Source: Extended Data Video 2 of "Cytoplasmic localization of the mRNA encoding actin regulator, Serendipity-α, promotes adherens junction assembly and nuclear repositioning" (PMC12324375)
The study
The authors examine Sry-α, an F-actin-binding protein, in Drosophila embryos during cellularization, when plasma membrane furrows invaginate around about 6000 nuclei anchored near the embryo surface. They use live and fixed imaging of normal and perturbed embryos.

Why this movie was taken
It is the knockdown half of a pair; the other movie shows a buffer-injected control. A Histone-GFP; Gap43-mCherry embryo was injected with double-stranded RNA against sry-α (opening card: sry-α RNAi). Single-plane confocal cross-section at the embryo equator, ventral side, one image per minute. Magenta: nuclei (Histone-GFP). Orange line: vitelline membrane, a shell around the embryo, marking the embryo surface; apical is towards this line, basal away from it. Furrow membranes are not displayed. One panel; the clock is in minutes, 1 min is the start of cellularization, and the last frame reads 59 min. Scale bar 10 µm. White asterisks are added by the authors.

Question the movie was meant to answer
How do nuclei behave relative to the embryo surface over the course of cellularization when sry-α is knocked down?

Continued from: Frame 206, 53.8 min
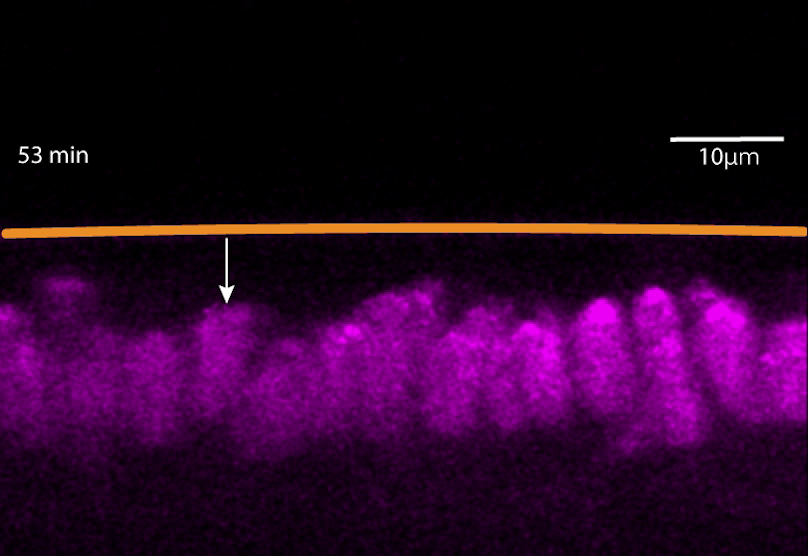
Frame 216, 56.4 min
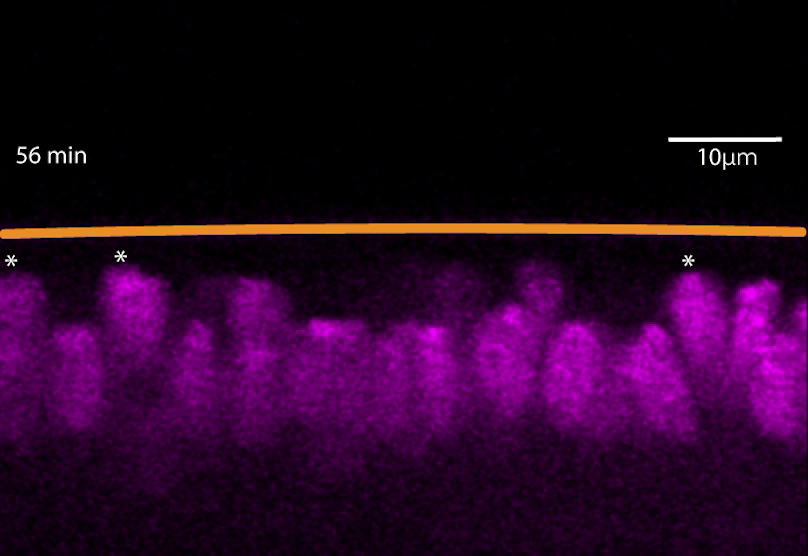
The knockdown layer breaks into two levels between clock 53 and 56 min, as individual nuclei take up very apical positions. The first asterisked nucleus brightens into a whole rounded body with its tip at about 3 µm below the vitelline membrane, half a micron or so higher than at 53 min. It is probably moving apically as well as coming into the section. The far-side asterisked nucleus gives the better case for upward movement: its tip rises from about 4.5 to 2.5 µm between 54 and 55 min, then settles near 3.5 µm. This reverses the normal direction of travel.

Beneath the first asterisked nucleus, chromatin spans roughly 13 to 21 µm at 54 min and then fades. Control nuclei lie at about that depth now, so this is probably a nucleus that repositioned normally and then left the section, rather than one lost from the layer. Many other knockdown tips lag near 8 µm.

No control nucleus is shallower than about 10 µm at this time, even though the control too may be starting gastrulation, which can pull ventral nuclei basally. Two-level stacking therefore belongs to the knockdown embryo. Nuclei without firm furrow support may be squeezed past one another, as both ends of the row slide inward from 54 to 55 min.

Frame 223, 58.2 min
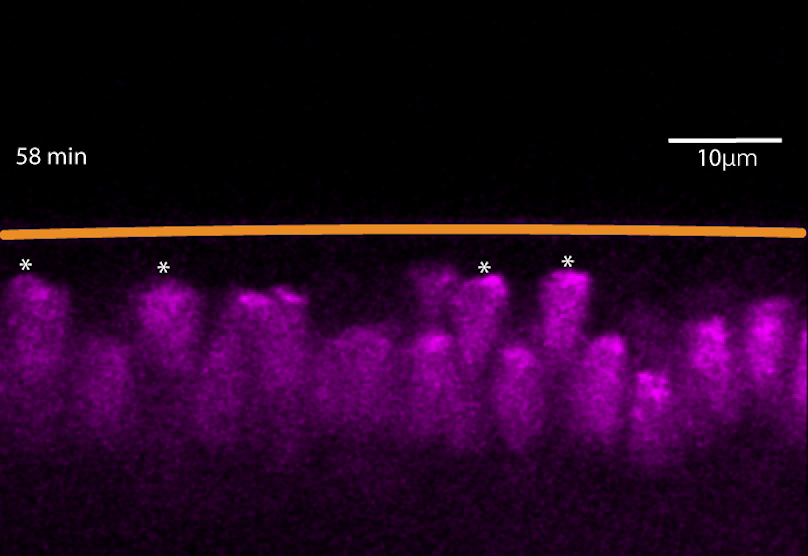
The knockdown layer separates further into shallow and deep nuclei between clock 56 and 58 min, with neighbours moving in opposite senses or not at all. Mid-row, faint tips at 3 to 4 µm below the vitelline membrane brighten into well-defined nuclei with asterisks. Their depth hardly changes as they brighten, so they were probably already shallow and come into the section. Between them, one nucleus descends from about 6.5 to 10 µm, mostly in the first minute, and its basal end also goes down, so this is displacement.

Near one end, a nucleus descends from about 8 to 12 µm. The asterisked nucleus next to it goes from 3.5 to about 7 µm and loses its mark, so a nucleus that popped up can turn basal again; the apical position is not a stable one.

Control nuclei still form one continuous row, with tips at about 13 µm, so even the descending knockdown nuclei only approach the normal depth. The defect lies in the mixture: some nuclei reposition and others remain at, or return to, their starting depth. Local furrow or cortical actin failure could produce such variation, with crowding forcing nuclei past each other. Furrows are not visible, so shared cells among these stacked nuclei cannot be tested here.

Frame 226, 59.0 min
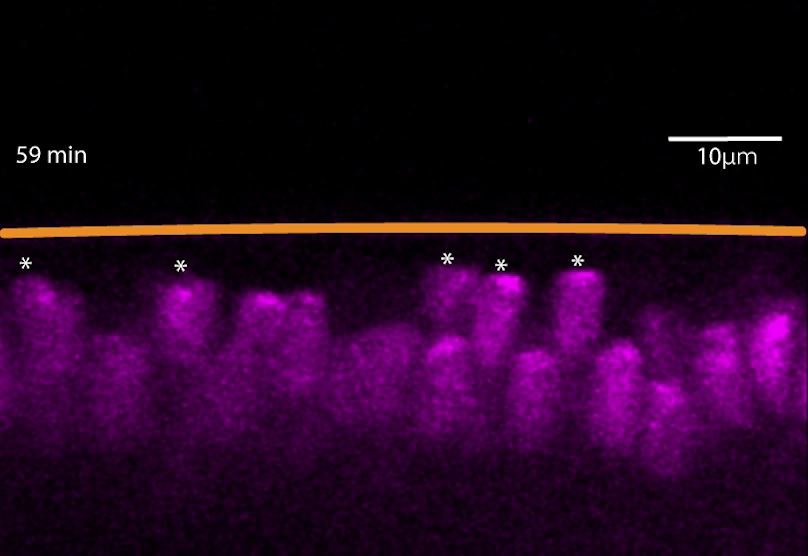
The knockdown embryo ends with nuclei interleaved at two depths instead of in one repositioned row. Between clock 58 and 59 min, the asterisked nuclei keep their tips about 3 to 4 µm below the vitelline membrane, no deeper than the layer was at the start. Neighbours mid-row lie near 9 to 10 µm, with several shallow nuclei tapering into the spaces between them. A faint shallow tip brightens without rising and gains an asterisk, supporting a neighbour entering the section.

Toward one end, the deepest nucleus moves another 1 µm or so, to nearly 13 µm, basal end included, and two others also deepen. Mid-row nuclei slide about 1 to 1.5 µm toward this end while the last nucleus moves less, so crowding may help push them down.

Control tips lie at about 13 µm by 58 min, all below about 10 µm and in one continuous row. The deepest knockdown nucleus has thus only reached the normal depth, its deep neighbours fall short of it, and the asterisked nuclei are the misplaced ones. Without Sry-α, nuclei elongate but do not relocate together. They have not been lost into the yolk in this section, and the link to furrow failure is an inference from other work.

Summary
During cellularization the *Drosophila* embryo encloses each cortical nucleus in its own cell, and the nuclei normally elongate and move basally together, by about 5–8 µm in wild-type embryos (PMC1794437). This embryo was depleted of Sry-α, which supports F-actin at furrow tips (PMC3820746).

By the movie's clock, nuclei began nearly round, about 3 µm below the vitelline membrane. By 21 min they had lengthened to 8–8.5 µm with tips near 3.5 µm, much as control nuclei elongate. From about 21 to 37 min many leaned, up to about 25–30°, while control nuclei stayed close to upright. Both embryos held their apical depth until 37 min, then moved about 1 µm basally by 41 min. After that the knockdown lagged: its tips moved by 0.5 µm or less between 41 and 47 min, against about 2 µm in the control.

After 49 min neighbours separated in depth. Some descended, while others appeared at, or moved back to, 3–4 µm. At 59 min shallow nuclei alternated with deeper ones at about 9–13 µm; the control row lay at about 13 µm by 58 min. Furrows, actin and microtubules were not visible, so the cause is inferred.

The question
Answered for this pair of embryos. After *sry-α* knockdown, nuclei elongate but fail to relocate basally as a coordinated layer. The 21 min frame shows the even row, 37 min the lean, 47 min the lag behind the control, and 55–59 min the very apical nuclei marked by asterisks. On the far side one tip rose by about 2 µm in a minute, against the normal direction, then sank again. Other shallow nuclei brightened at constant depth, so some entered the section rather than rose in view.

Sinking is not the defect: the deepest nuclei only reach control depth. The limits are one embryo and one plane per condition, a control that starts about 1.5–2 µm deeper, and possible early gastrulation at the end.

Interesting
1. Elongation and basal relocation came apart: lengthening was close to normal while descent lagged. I am fairly confident of this here. Imaging furrow tips and nuclei together would show whether nuclei descend only where a furrow advances, and whether slow furrows leave them behind.

2. Leaning preceded the depth defect by at least ten minutes and eased before the lag began. Weak lateral support may first let nuclei tip, then let them slip past one another. I have moderate confidence in the lean and low confidence in the link. Tracking tilt and depth in three dimensions, in several embryos, would test it.

3. Very apical positions were not always stable, and they arose as the row slid and crowded. Compression may squeeze poorly braced nuclei upward, or microtubules may pull them back once actin no longer opposes them. Volumetric imaging with labelled microtubules and furrows, plus local furrow ablation in control embryos, could separate these.

